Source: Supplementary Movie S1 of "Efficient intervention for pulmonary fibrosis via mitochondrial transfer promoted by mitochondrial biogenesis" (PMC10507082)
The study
The authors treat human placenta-derived mesenchymal stem cells (hMSC) with the drug pioglitazone and iron oxide nanoparticles, and test how these treatments affect the passing of mitochondria to injured lung cells, as a possible therapy for pulmonary fibrosis.

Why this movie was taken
It shows the untreated hMSC; a companion movie shows the jointly treated cells (Pg-Fe-hMSC). hMSC were mixed with mouse TC-1 alveolar epithelial cells injured with bleomycin. Red: MitoTracker, loaded into the hMSC before mixing, so it marks hMSC mitochondria. Green: GFP expressed by the TC-1 cells. Single panel, live confocal imaging at 37 °C, one image every 5 min. The printed clock gives time since mixing, from 2 h 00 min to 3 h 35 min (20 frames); the camera timestamps span about 100 min. Scale bar 50 µm. White arrows in the first frame were added by the authors; their meaning is not stated for this movie.

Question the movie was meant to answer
Does red mitochondrial signal from untreated hMSC appear in the green injured cells during this period, and if so where, when and how much?

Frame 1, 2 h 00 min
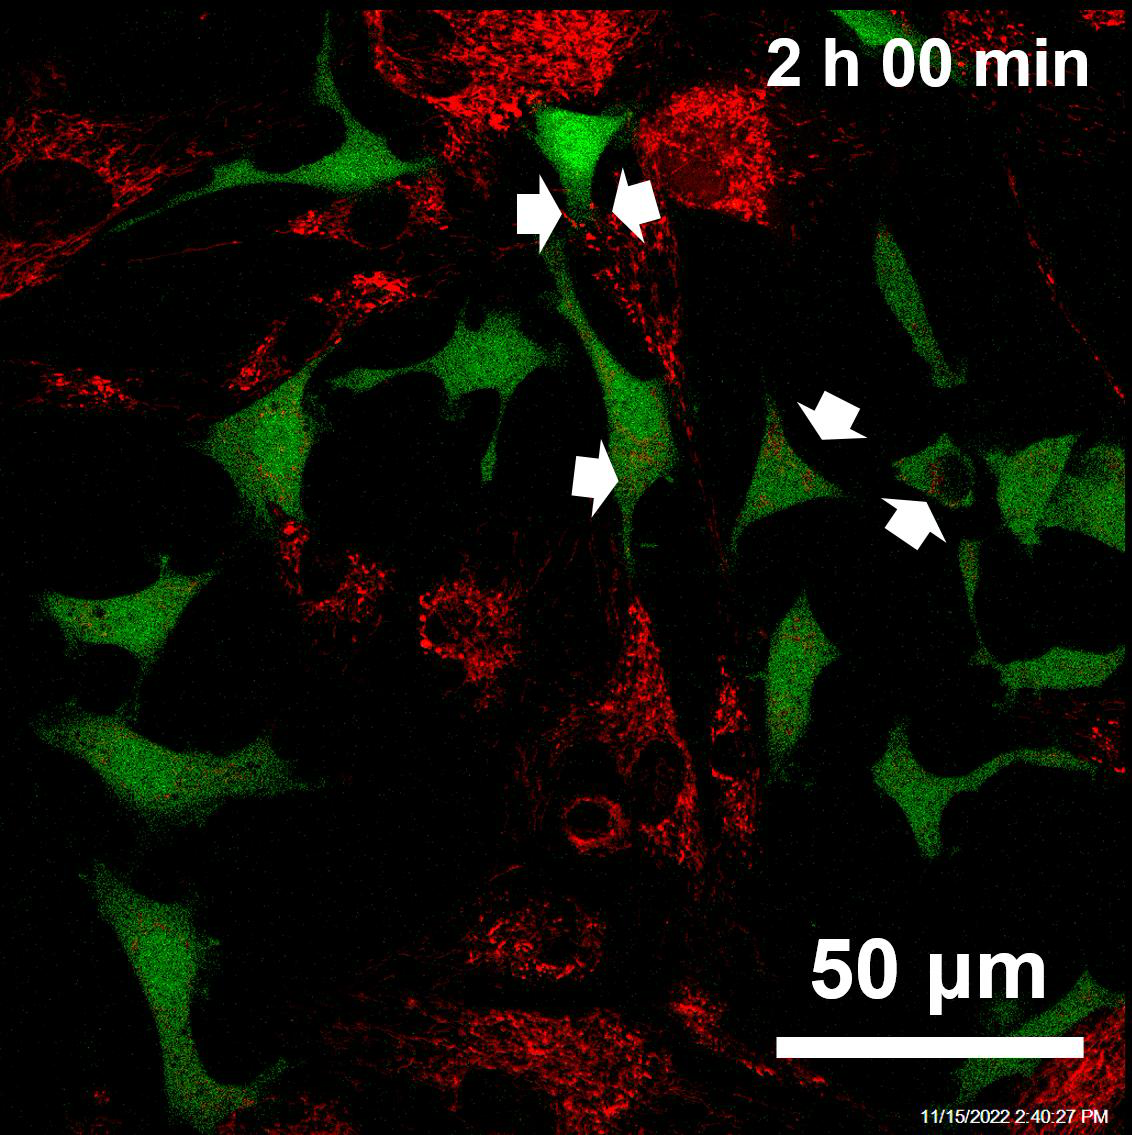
Two cell types share this dish: human mesenchymal stem cells, whose own mitochondria were loaded with MitoTracker, and GFP-expressing mouse TC-1 alveolar epithelial cells injured with bleomycin. Bleomycin breaks DNA and generates oxidants that can impair mitochondria. In other co-cultures, stem cells pass mitochondria to stressed neighbours through tunnelling nanotubes, with the adaptor Miro1 linking the organelles to motors, or through gap-junction-dependent contacts and vesicles. The movie tests how much of this untreated hMSC do.

At 2 h, the hMSC are spread and hold dense mitochondrial networks around dark nuclei, with files of mitochondria reaching into long, thin processes. The TC-1 cells remain attached, spindle-shaped or stellate, so injury has not made most of them round up. Several hMSC already touch or closely flank them; one mitochondria-filled process runs beside the long TC-1 cell at the centre, and hMSC mitochondria abut the tip of the bright TC-1 cell above it.

Some TC-1 cells, including arrowed ones, already contain faint, sparse MitoTracker specks, far weaker than the hMSC networks. Early transfer before filming could explain them, but so could dye leaking from hMSC and staining the TC-1 cells' own mitochondria, or hMSC processes overlapping in depth. This is therefore the baseline: later gains must exceed it.

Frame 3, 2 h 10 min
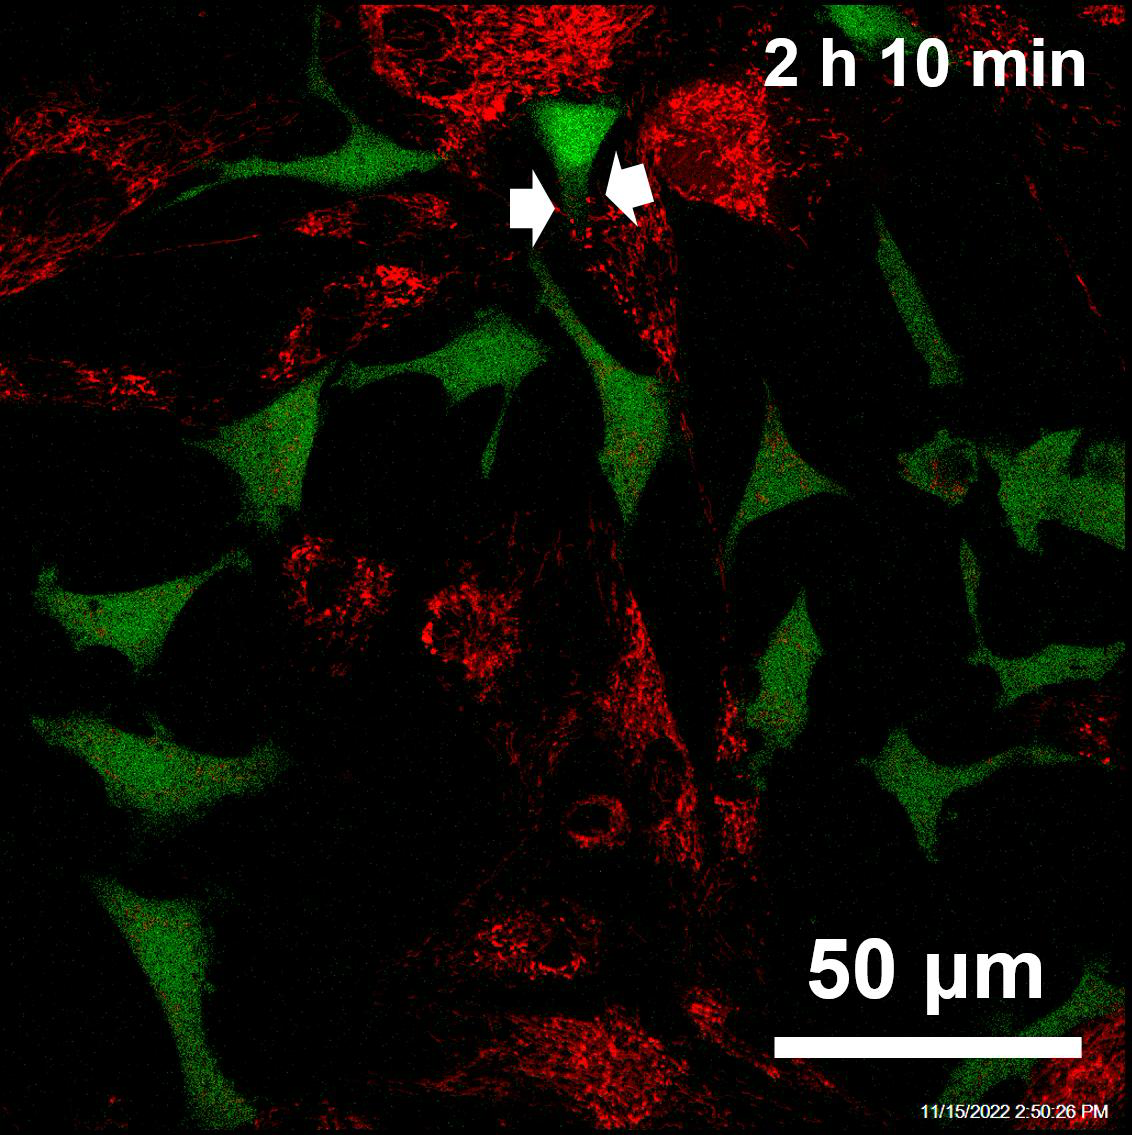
Both cell types are remodelling their contacts, but the TC-1 cells show no clear gain in MitoTracker over the 2 h baseline. The hMSC below the left-hand stellate TC-1 cell pulls its mitochondria-bearing process away from that cell's lower end, opening a gap by 2 h 10 min. Meanwhile the TC-1 cell right of centre shifts its lower end against a neighbouring hMSC, and the long central TC-1 cell retracts its lower tail by several micrometres. Actomyosin contraction and adhesion turnover probably drive these movements, so the touching surfaces through which mitochondria might pass are short-lived.

At the arrowed tip of the bright TC-1 cell, the hMSC mitochondria rearrange but stay crowded at the boundary. None can be followed into the TC-1 cell body. Motors may be moving them within the hMSC, but overlap in depth could also place them at the tip. The faint specks in the triangular TC-1 cell persist without clear increase, so they remain ambiguous.

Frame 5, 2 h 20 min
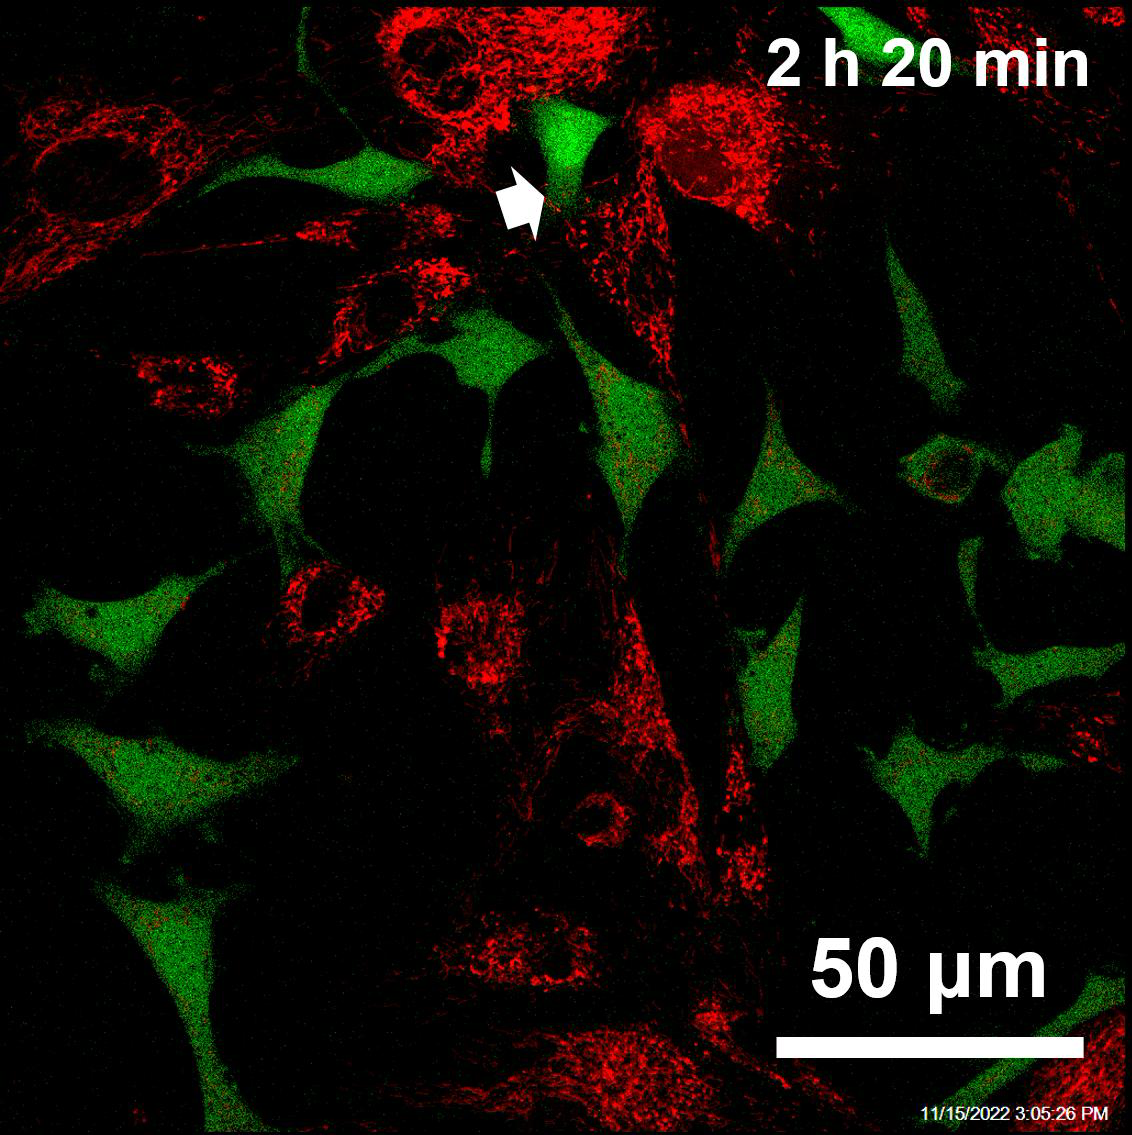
The injured TC-1 cells are still motile and are rebuilding contact with the hMSC. Over 10 min by the printed clock (15 min by the camera's), the left-hand stellate TC-1 cell sends forked, thin protrusions from its lower end to the hMSC below, closing the gap that had opened by 2 h 10 min; most of the reach comes by 2 h 15 min. Actin-driven protrusion probably powers this. These extensions carry GFP cytoplasm, and no hMSC mitochondria are seen moving up them, so contact alone has not yet produced visible delivery.

The long central TC-1 cell shifts the other way at its two ends: it re-extends its lower tail by about 7 µm, while its upper process thins and draws back from beside the arrowed tip. The branched TC-1 cell at lower right pinches its side arm to a thread and pulls its end away from the neighbouring hMSC. The far-left hMSC gathers its stretched mitochondrial network into a compact ring.

At the arrowed tip, a few MitoTracker puncta now overlap the dim end of the TC-1 cell, making this the best candidate for transfer, although an hMSC edge above or below could look the same. Specks elsewhere show no convincing gain.

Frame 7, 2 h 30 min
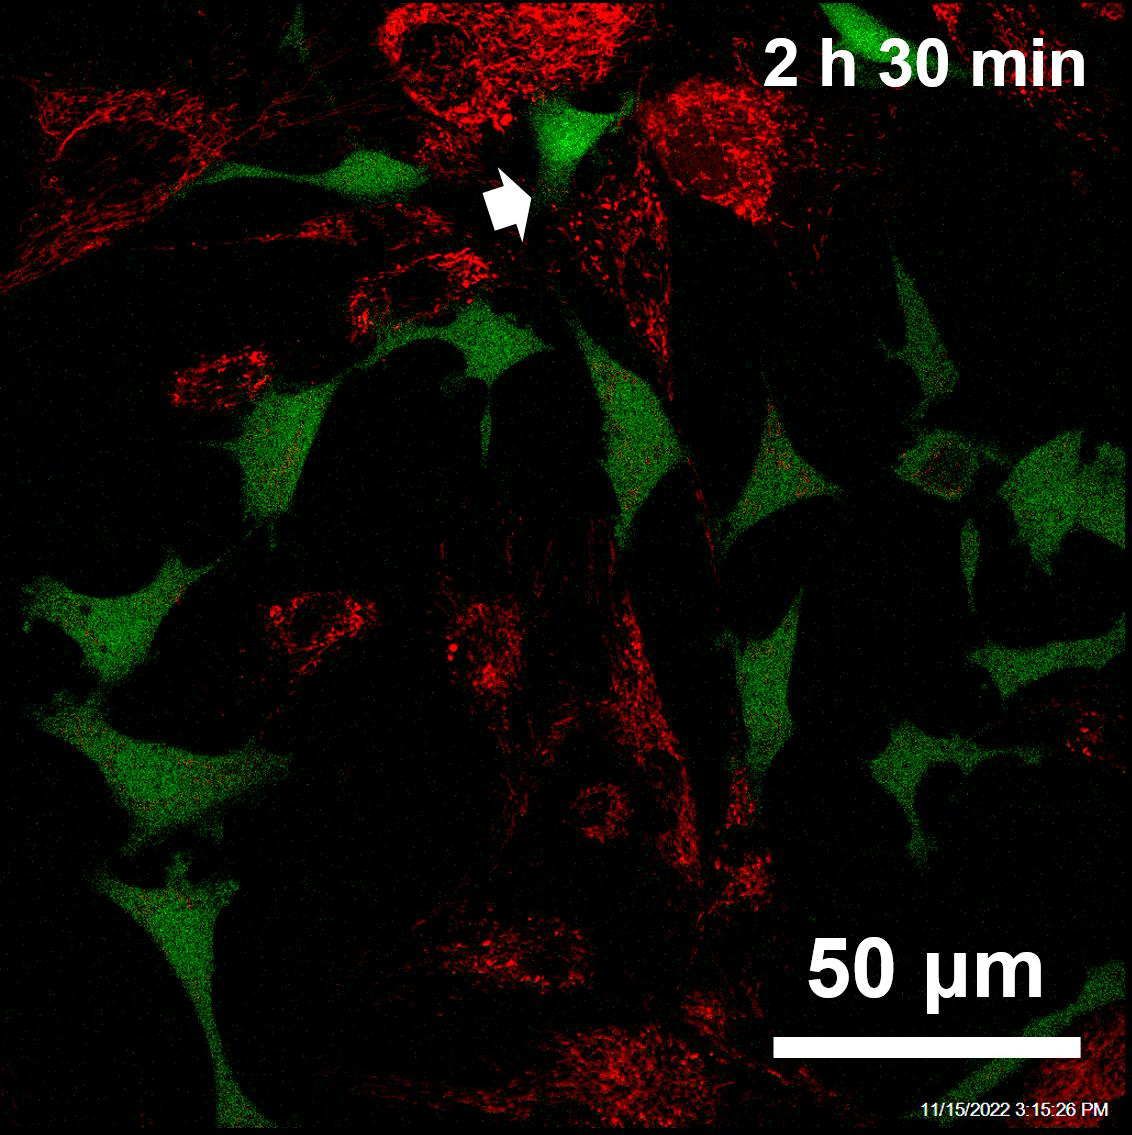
The TC-1 cells and hMSC keep exchanging contacts faster than any visible mitochondrial handover. The left-hand stellate TC-1 cell withdraws its forked protrusions, mostly after 2 h 25 min, while the hMSC below shifts away. Their contact therefore breaks again, with no MitoTracker-filled strand left in the TC-1 cell. Meanwhile, the small far-left hMSC migrates to that cell's upper edge, bringing a compact mitochondrial network beside it.

The long central TC-1 cell retracts its upper process by another 7 µm or so, leaving its end about 20 µm from where it began beside the arrowed tip. It carries no evident hMSC mitochondria back with it. The TC-1 cell right of centre extends its lower end beside and partly over a mitochondria-rich hMSC, which is itself moving away. Overlap in depth could explain the mixed signal.

At the arrowed tip, the overlapping puncta stand out less, weakening the case for stable uptake. In the rounded arrowed cell, the MitoTracker patch around the nucleus fades sharply between 2 h 25 and 2 h 30 min, more than the hMSC networks do. Focus, cell flattening or depolarization could cause this; the signal is being lost from view, not built up.

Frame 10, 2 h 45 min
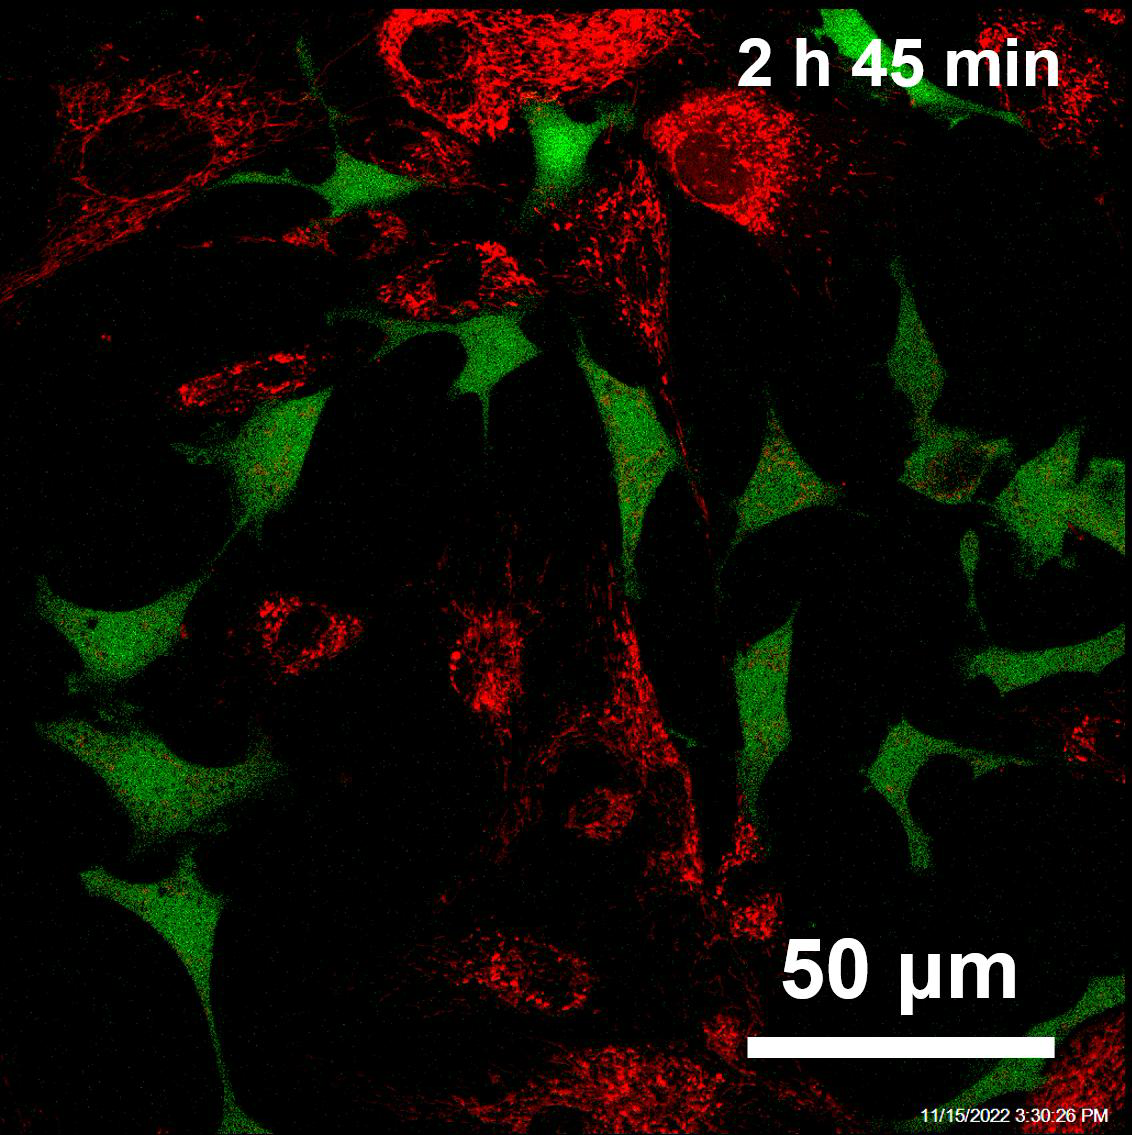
The hMSC are tightening their hold on the injured TC-1 cells, but visible contact still outpaces any provable delivery. The small hMSC above the crescent-shaped TC-1 cell slides along until its mitochondrial network lies against that cell's upper edge, and the one above the left-hand stellate TC-1 cell elongates along its top. The mitochondria stay on the hMSC side at both borders.

The long central TC-1 cell extends its lower tail by about 7 µm, in stops and starts, to the mitochondrial files of the hMSC below, probably by actin-driven protrusion. Along its flank, the hMSC process now shows a nearly continuous file of mitochondria, perhaps from microtubule transport, yet none branches into the TC-1 cell.

A single bright MitoTracker punctum appears at the right corner of the triangular TC-1 cell at 2 h 40 min, about 1 µm beyond the visible GFP edge, and is still there at 2 h 45 min. No hMSC process leads to it, so it could be a released vesicle, debris or a mitochondrion in a GFP-poor edge. Specks inside this cell and the central one look more numerous, but the hMSC networks and GFP brighten too, so sharper focus could explain them. At the previously arrowed tip, hMSC mitochondria again crowd the dim end without entering the body.

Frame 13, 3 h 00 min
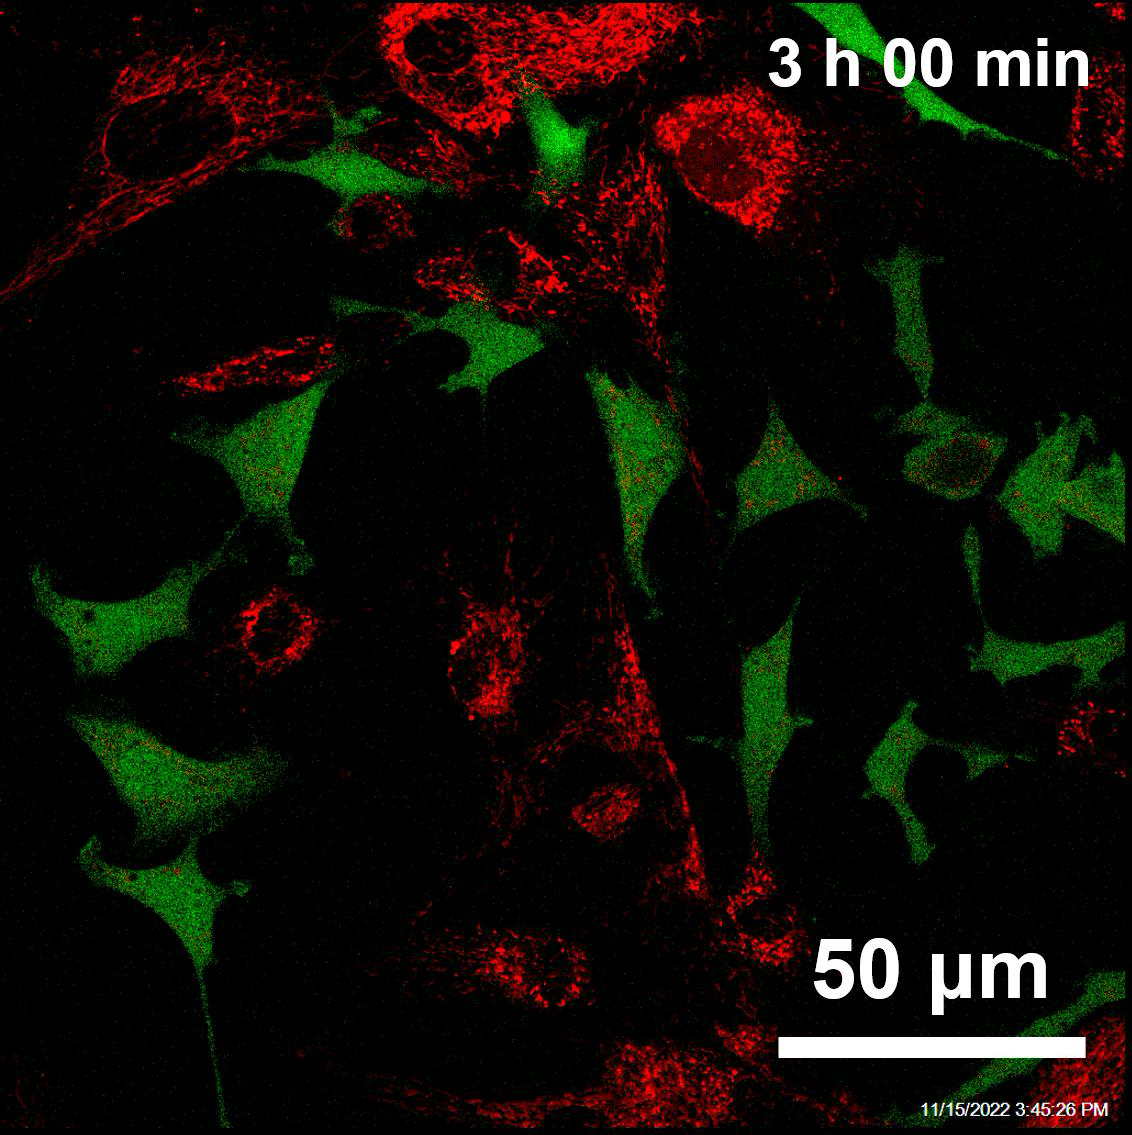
The closest contact now resolves in a way that argues against transfer. At 2 h 45 min, hMSC mitochondria lay beside and partly over the lower end of the TC-1 cell right of centre. By 3 h 00 min that end has lengthened and narrowed, while the hMSC has moved on and its network has opened into a ring whose dense part lies about 3 µm below the tip. One or two puncta still touch the dim tip at 2 h 55 min, but the rest travel with the hMSC, so the mixed signal was probably overlap or adjacency.

A new overlap forms above the crescent-shaped TC-1 cell: from 2 h 55 min it pushes a GFP-dim upper lobe among the mitochondria of the small hMSC. Red and GFP mix there, but none reaches the GFP-rich body.

The long central TC-1 cell thrusts its lower tail another 7 µm by 2 h 50 min, then pulls it back, leaving a small GFP patch near its former tip; its upper process shortens further. The left-hand stellate cell grows a new lower foot toward the hMSC below, which rounds up and shifts aside. The TC-1 cell near the top left has withdrawn its long upper process. Specks fade at 2 h 50 min and return with overall brightness, showing no sustained gain.

